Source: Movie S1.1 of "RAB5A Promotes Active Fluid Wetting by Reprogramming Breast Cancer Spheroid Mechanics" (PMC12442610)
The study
The authors make spheroids from MCF10.DCIS.com cells, a human model of breast ductal carcinoma in situ, place them on surfaces coated with matrix proteins, and test how the endosomal protein RAB5A affects their behaviour and mechanics. The cells carry either a doxycycline-inducible RAB5A construct or an empty vector.

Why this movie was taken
It is the basic brightfield comparison of the two conditions on fibronectin-coated glass. Left panel, labelled EV: empty vector control spheroid. Right panel, labelled RAB5A: spheroid expressing RAB5A. Expression is induced with doxycycline about 16 h before the experiment. Spheroids are usually made from about 250 cells each and are left on the surface for at least 30 min before imaging. There is no fluorescent marker; contrast comes from transmitted light only. The printed clock runs from 0 to 1200 min (20 h) over 121 frames, so about 10 min per frame. Scale bar 100 µm.

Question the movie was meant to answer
What do the spheroid and its cells do over time on a fibronectin-coated surface, and does RAB5A expression make any difference?

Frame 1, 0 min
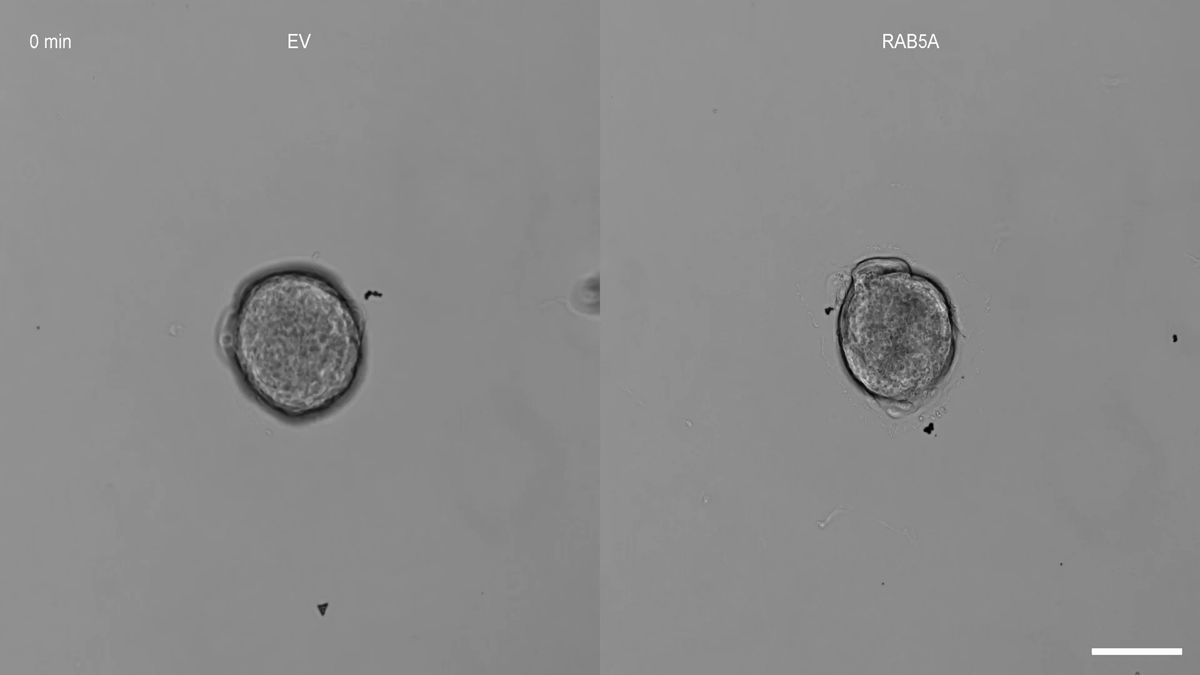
Each spheroid is a ball of a few hundred breast carcinoma cells held together by cadherin junctions and contractile cortical actin, which together act like a tissue surface tension and favour a rounded shape. The fibronectin beneath offers a competing attraction: integrins bind it, link it to actin, and can let basal cells spread and pull the ball flat, as a droplet wets a surface. The outcome depends on the balance between cell-cell cohesion, cell-matrix adhesion and cell motility. RAB5A drives early endosome formation and fusion, so raising it could shift this balance by changing the traffic of integrins, cadherins and growth factor receptors. In other work, RAB5A-induced endosome formation and macropinocytosis unjam crowded epithelia (reviewed in PMC13663687).

At present cohesion still dominates in both: each spheroid is compact and nearly round, with cells packed too tightly to tell apart. The control is the larger, about 150 by 170 µm, with a smooth edge, one small bump and no visible lamella. The RAB5A spheroid, about 130 by 150 µm, has already engaged the fibronectin: a very faint scalloped lamellar edge surrounds much of it, some 10-40 µm beyond the ball, with a lobe of cells at the upper pole and a small flat tongue at the lower. With at least 30 min of contact before imaging and a smaller ball, this early difference cannot yet be credited to RAB5A.

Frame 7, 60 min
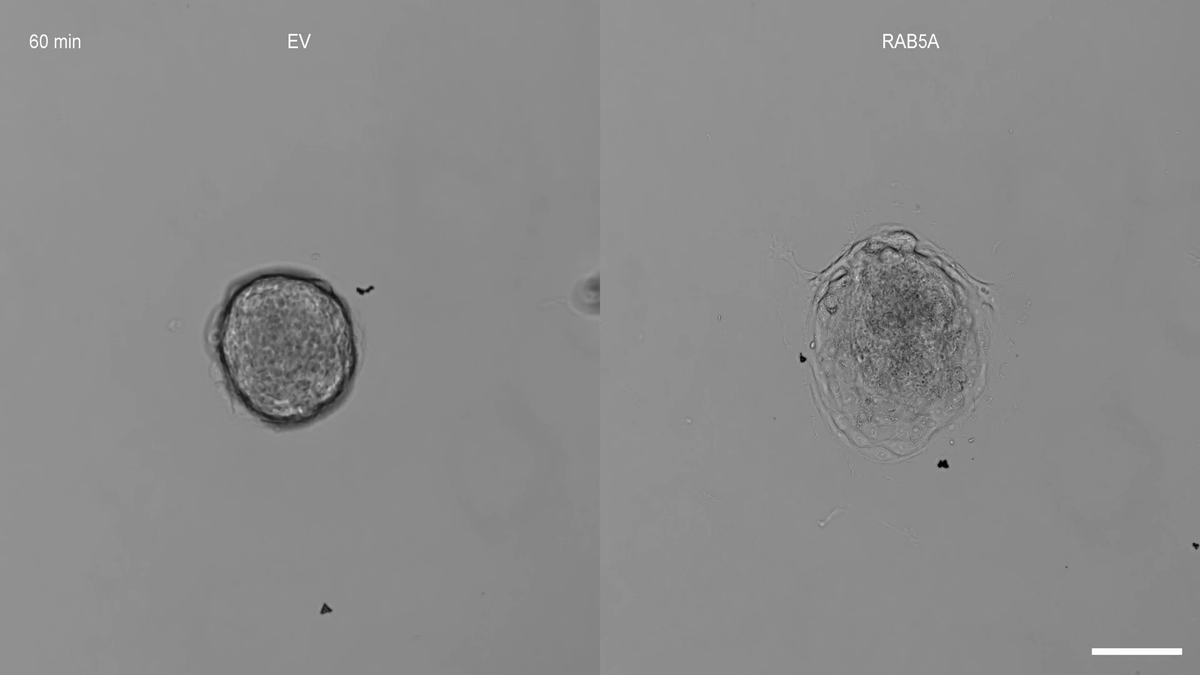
The RAB5A spheroid is wetting the fibronectin: adhesion and protrusion are now overcoming the cohesion that kept it round. The lower pole goes first, the flat tongue of cells growing into a thin skirt within 10-20 min, and spreading then extends along both flanks. By 60 min the footprint of cell bodies is roughly 200 by 265 µm, two to three times its starting area, and the faint scalloped lamellar edge still runs ahead of it. The steep refractile rim has given way to a shallow edge, and individual flattened cells can be made out around a still-thick, off-centre core. The margin advances as a continuous sheet, so junctions probably hold while integrin-anchored lamellipodia pull outward. Fine branched fibres at the upper shoulders may be adhesive protrusions or matrix strands under tension.

The control stays compact and round, with at most faint protrusions at its base. RAB5A may speed integrin recycling or make cell neighbours exchange more easily, but one pair cannot exclude a head start in attachment.

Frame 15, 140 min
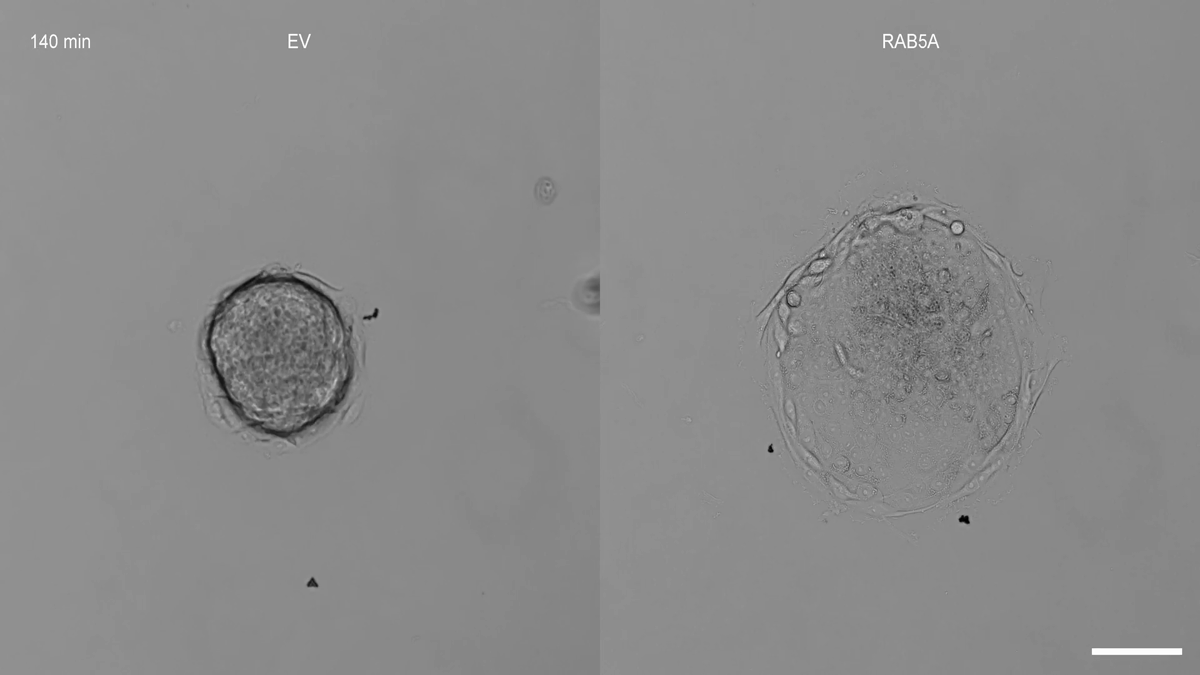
The RAB5A spheroid is turning from a ball into a monolayer. Its footprint doubles again, to about 295 by 350 µm, within 80 min, far too fast for division to explain, so flattening and rearrangement of existing cells must supply the area. The thick core thins and shrinks toward the upper pole as spread cells with visible nuclei fill the lower half, suggesting that core cells settle into the basal layer, which requires neighbour exchange.

Expansion is steady and coherent, fastest at the lower pole and sides, with no obvious cell dispersal. Many rim cells are elongated along the margin rather than pointing outward, suggesting circumferential tension, perhaps an actin cable, while lamellipodia and interior cells drive advance. The upper-shoulder fibres mostly move out with the rim, favouring cell protrusions over matrix strands.

The control keeps its steep edge, but thin protrusions now widen around its base. It can engage fibronectin, so the difference so far is rate or onset, not ability.

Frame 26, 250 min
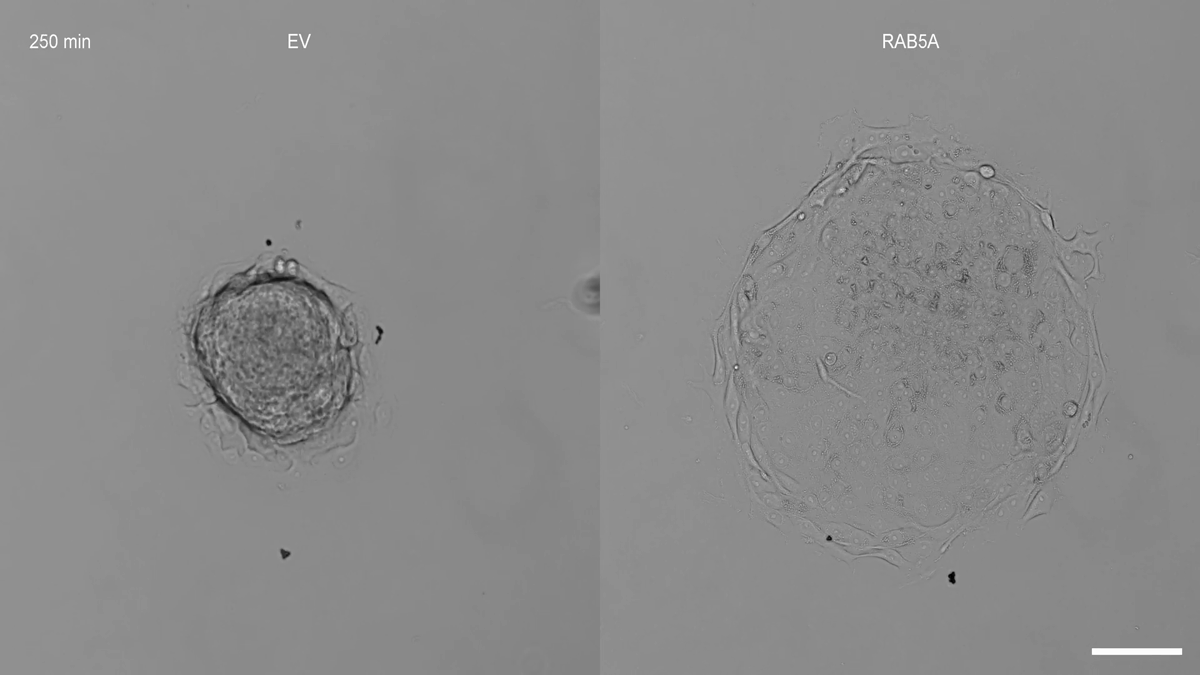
The RAB5A spheroid has nearly finished becoming a monolayer. The thick core loosens and breaks into scattered dark patches, leaving flat cells with visible nuclei almost everywhere, so former core cells have probably found places on the fibronectin. The footprint nearly doubles again, to about 415 by 470 µm. Spread over some 250 cells (the usual number), that is roughly 600 µm² each, plausible for a single flat layer. The dark remnants drift apart without sweeping toward one side, as expected of a sheet stretching radially. They may be cells still on top, folded borders or trapped debris.

The margin keeps advancing at about 0.5 µm/min, close to its earlier pace, so losing the core has not yet slowed it. Elongated cells still run along the rim, but broad lamellae now reach beyond them at the top and right shoulder without detaching.

In the control, a ragged skirt of lamellae widens, especially at the lower pole, and the steep edge softens. Its core remains thick: it resembles a stage the RAB5A spheroid passed within the first hour, supporting a delay of about three hours or more. Bright rounded pairs also appear at the control's upper edge, one at 210 min that flattens at once and one at 250 min; these are probably cells dividing where the skirt gives them room.

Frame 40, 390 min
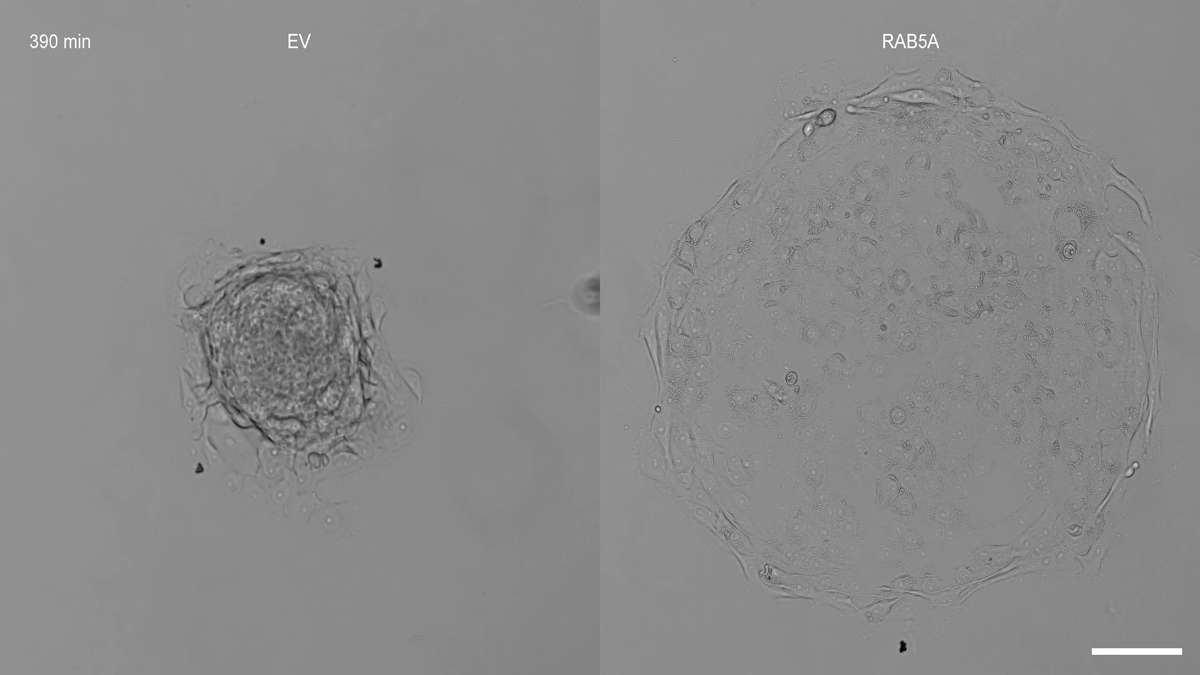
The RAB5A cells have used up the visible reserve in the core, so the sheet now probably grows mainly because each cell flattens and stretches. The footprint increases about 1.7-fold to roughly 570 by 605 µm, or about 1,000 µm² per cell if some 250 cells remain. The rim still advances near 0.5 µm/min, with no slowing or obvious scattering, so pull from the margin still seems to outweigh resistance within the sheet. The former core's dark patches resolve into granular crescents and rings that wrap individual nuclei. They are therefore most likely perinuclear vesicles or organelles rather than cell borders or debris, but brightfield cannot identify RAB5A endosomes.

The control's cells push flat lamellae nearly 100 µm beyond the core at the lower pole, and the core's edge breaks into elongated cells wrapped around it. The core barely shrinks, so few upper cells are being recruited. The control now lags by about four to five hours, and this widening gap suggests slower spreading as well as later onset.

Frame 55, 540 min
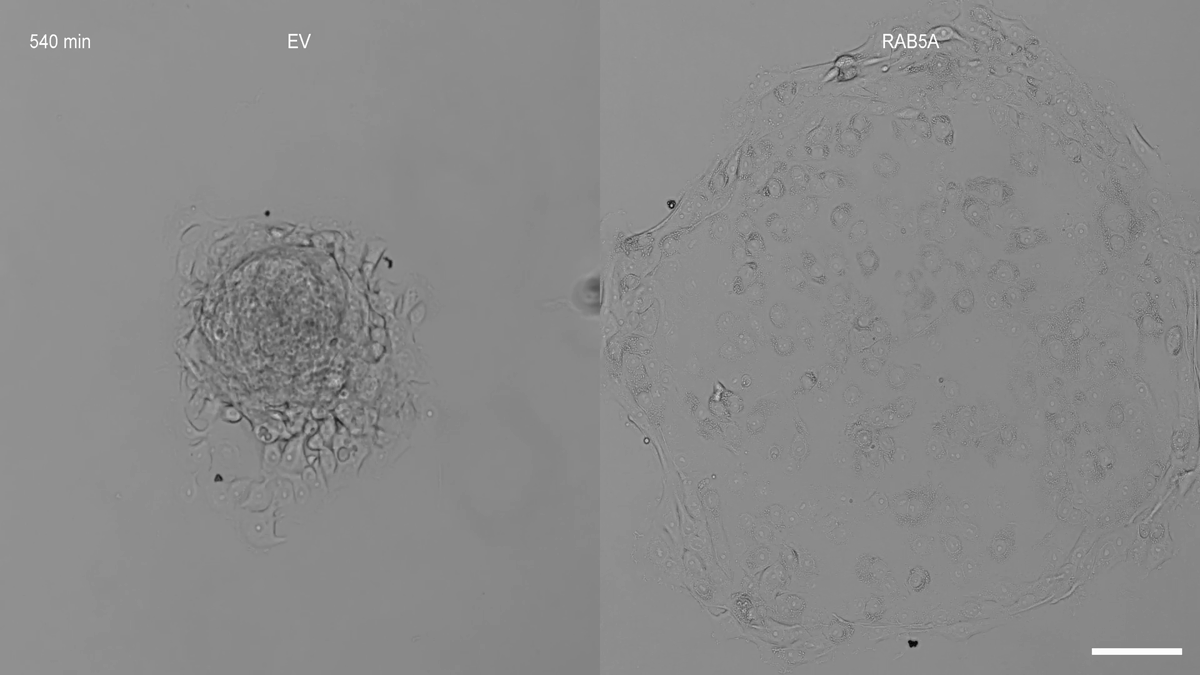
The control's cells are now loosening from the core rather than only wrapping around it. At the lower pole and flanks, spindle-shaped cells turn outward in place of the former steep edge, and the skirt fills with flat, nucleated cells, so more core cells are probably reaching fibronectin. Several cells at the core's edge round up and shine between about 420 and 490 min; on the left, top and right flanks single spheres become pairs within 10-20 min, most of which then flatten. This sequence fits mitotic rounding and cytokinesis, although a few that round without pairing may only have lost adhesion. The control's footprint, about 285 by 380 µm, resembles RAB5A's at 140 min. However, its core is far thicker, so it is not simply a delayed copy.

The RAB5A sheet keeps thinning as it outgrows the field: it is over 725 µm tall, at least 1,500 µm² per cell if 250 remain. The rim advances near 0.4 µm/min, slightly slower, and straightens or bows inward between advancing corners, as a tensed edge would. The perinuclear granules persist, now as rings around widely spaced nuclei.

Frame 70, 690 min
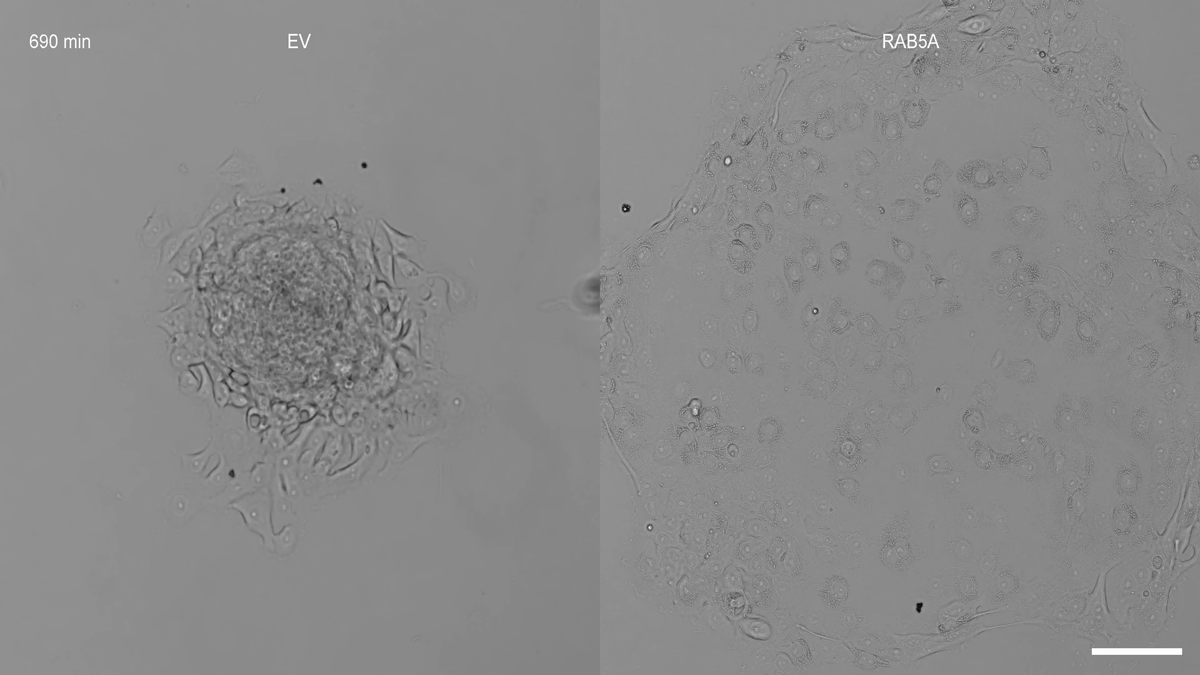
The control spheroid's cells keep leaving the core's edge, but as a loose fringe rather than a coherent sheet. Spindle and triangular cells point outward around most of the perimeter with gaps between them, so adhesion and traction are now pulling rim neighbours apart. The footprint grows about 1.4-fold, to some 340 by 440 µm. The smooth ring around the core breaks up, yet the core stays thick and broad, so it is probably slumping while most upper cells remain unrecruited.

A floating bright doublet lands beside the control around 640 min and is flat by 690 min. Its origin is unknown. If it came from this culture, fibronectin supports quick spreading of free cells, which would point to cohesion or poor rearrangement holding the spheroid back.

The RAB5A sheet reaches its limit. Its cells move outward only some 20 µm in this interval, less than half the shift of the previous 150 min, and their outward flow stops at about 660-690 min. Its rim also tears: a slit inside the lower-right margin opens by about 610 min into a curved gap closed off by a narrow band of cells. With no core reserve, tension in the stretched layer has probably caught up with the margin's pull and now exceeds what some junctions can hold.

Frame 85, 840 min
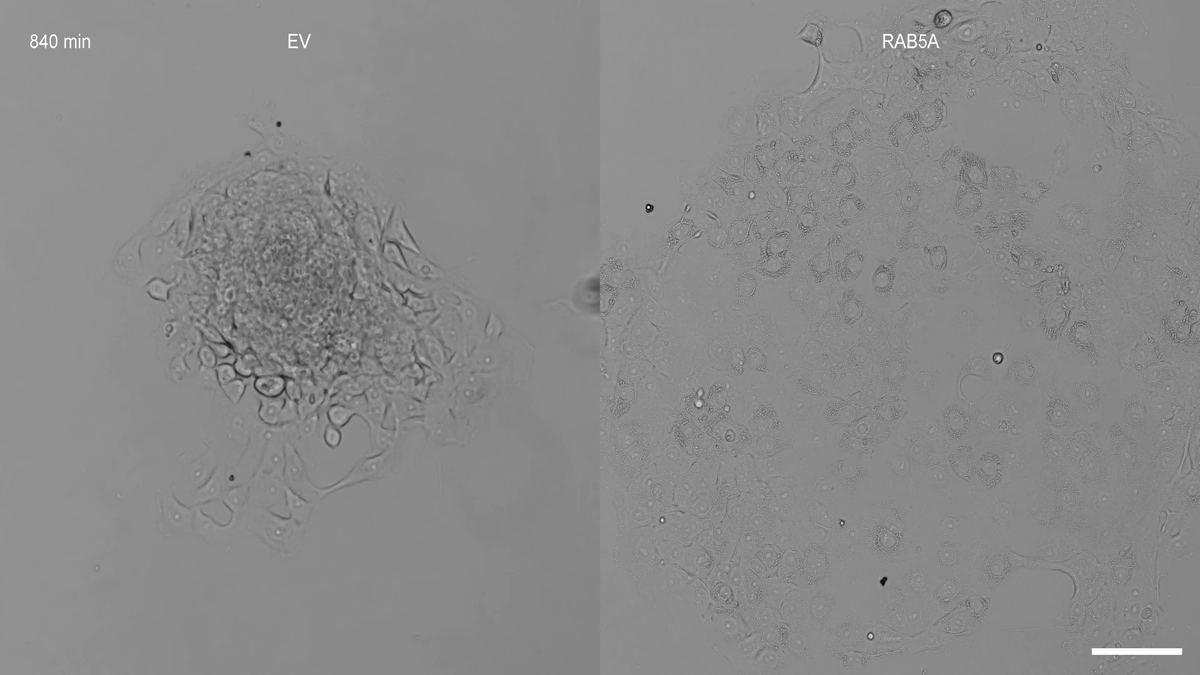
The RAB5A sheet has passed its peak and now recoils. Its cells reverse direction and draw inward at about 0.1 µm/min, so the tracked interior loses roughly a tenth of its area. The lower-right gap widens into a smooth arch spanned by a thinning strand, and the elongated upper-left rim cells lose their taut alignment and pull back. One rim cell is left outside, rounded and tied to the sheet by a fine thread, which suggests it stayed anchored as its neighbours retracted. Contractile tension in an overstretched layer probably now exceeds the rim's grip on fibronectin, while the interior remains largely connected.

The control still spreads, but its rim is pulled hard enough to tear. In the lower skirt, slits between outward-pointing cells open from about 700 min into a gap bounded by a smooth, curved band of cells, still open at 840 min with rounded cells projecting into it. Such an inward-curved edge is typical of contractile actin strung between adhesion sites, so too few core cells arrive to refill the space. The core's sharp ring dissolves into a gently sloping mound, suggesting that upper cells are gradually settling. Bright pairs over its left and upper-left edge at 730 and 780 min, gone within 10-20 min, are probable divisions. The footprint reaches roughly 440 by 480 µm, yet a thick centre remains.

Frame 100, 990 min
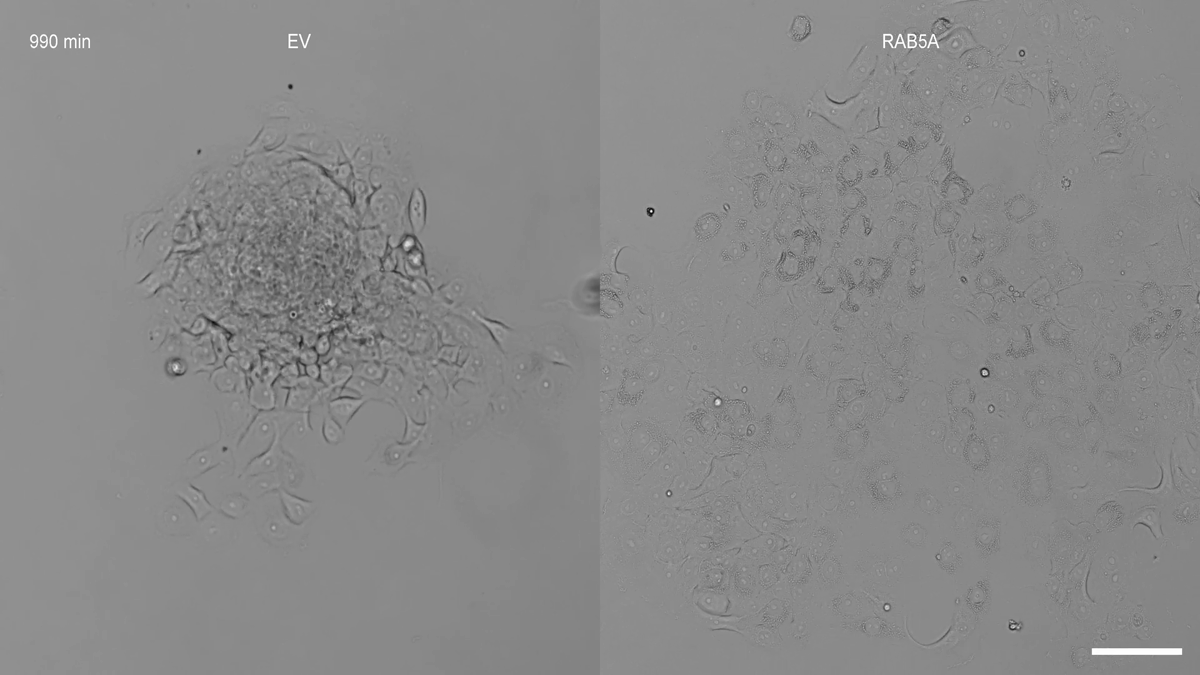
The RAB5A sheet is now dewetting at its fastest. Its cells draw inward by a median of about 25 µm, peaking near 0.2 µm/min around 860-920 min, and the tracked interior shrinks by roughly a fifth. Nuclei with their granular rings crowd together toward the upper left as the margin there retreats. The thread to the cell left outside snaps by about 900 min, and that cell stays rounded and alone. The strand across the lower-right gap is lost, and concave edges multiply at the upper left, lower right and bottom, so stretched cells are probably separating. Loss of rim anchorage would let stored tension pull the layer back, although falling adhesion or rising contractility could each cause it.

The control's junctions also keep failing where its rim pulls hardest. The curved band closing the gap in the lower skirt gives way by about 900 min, leaving the space open to bare fibronectin, and its right-hand cells draw back into a short strand. The lower margin stalls, so the footprint grows little except along the right flank, where spindle cells move out. The dense centre still narrows among flat, nucleated cells, supporting slow settling. A lower-left rim cell rounds at 950 min and is a pair by 970 min; a right-flank cell does the same from 970 to 990 min. Both are probable divisions.

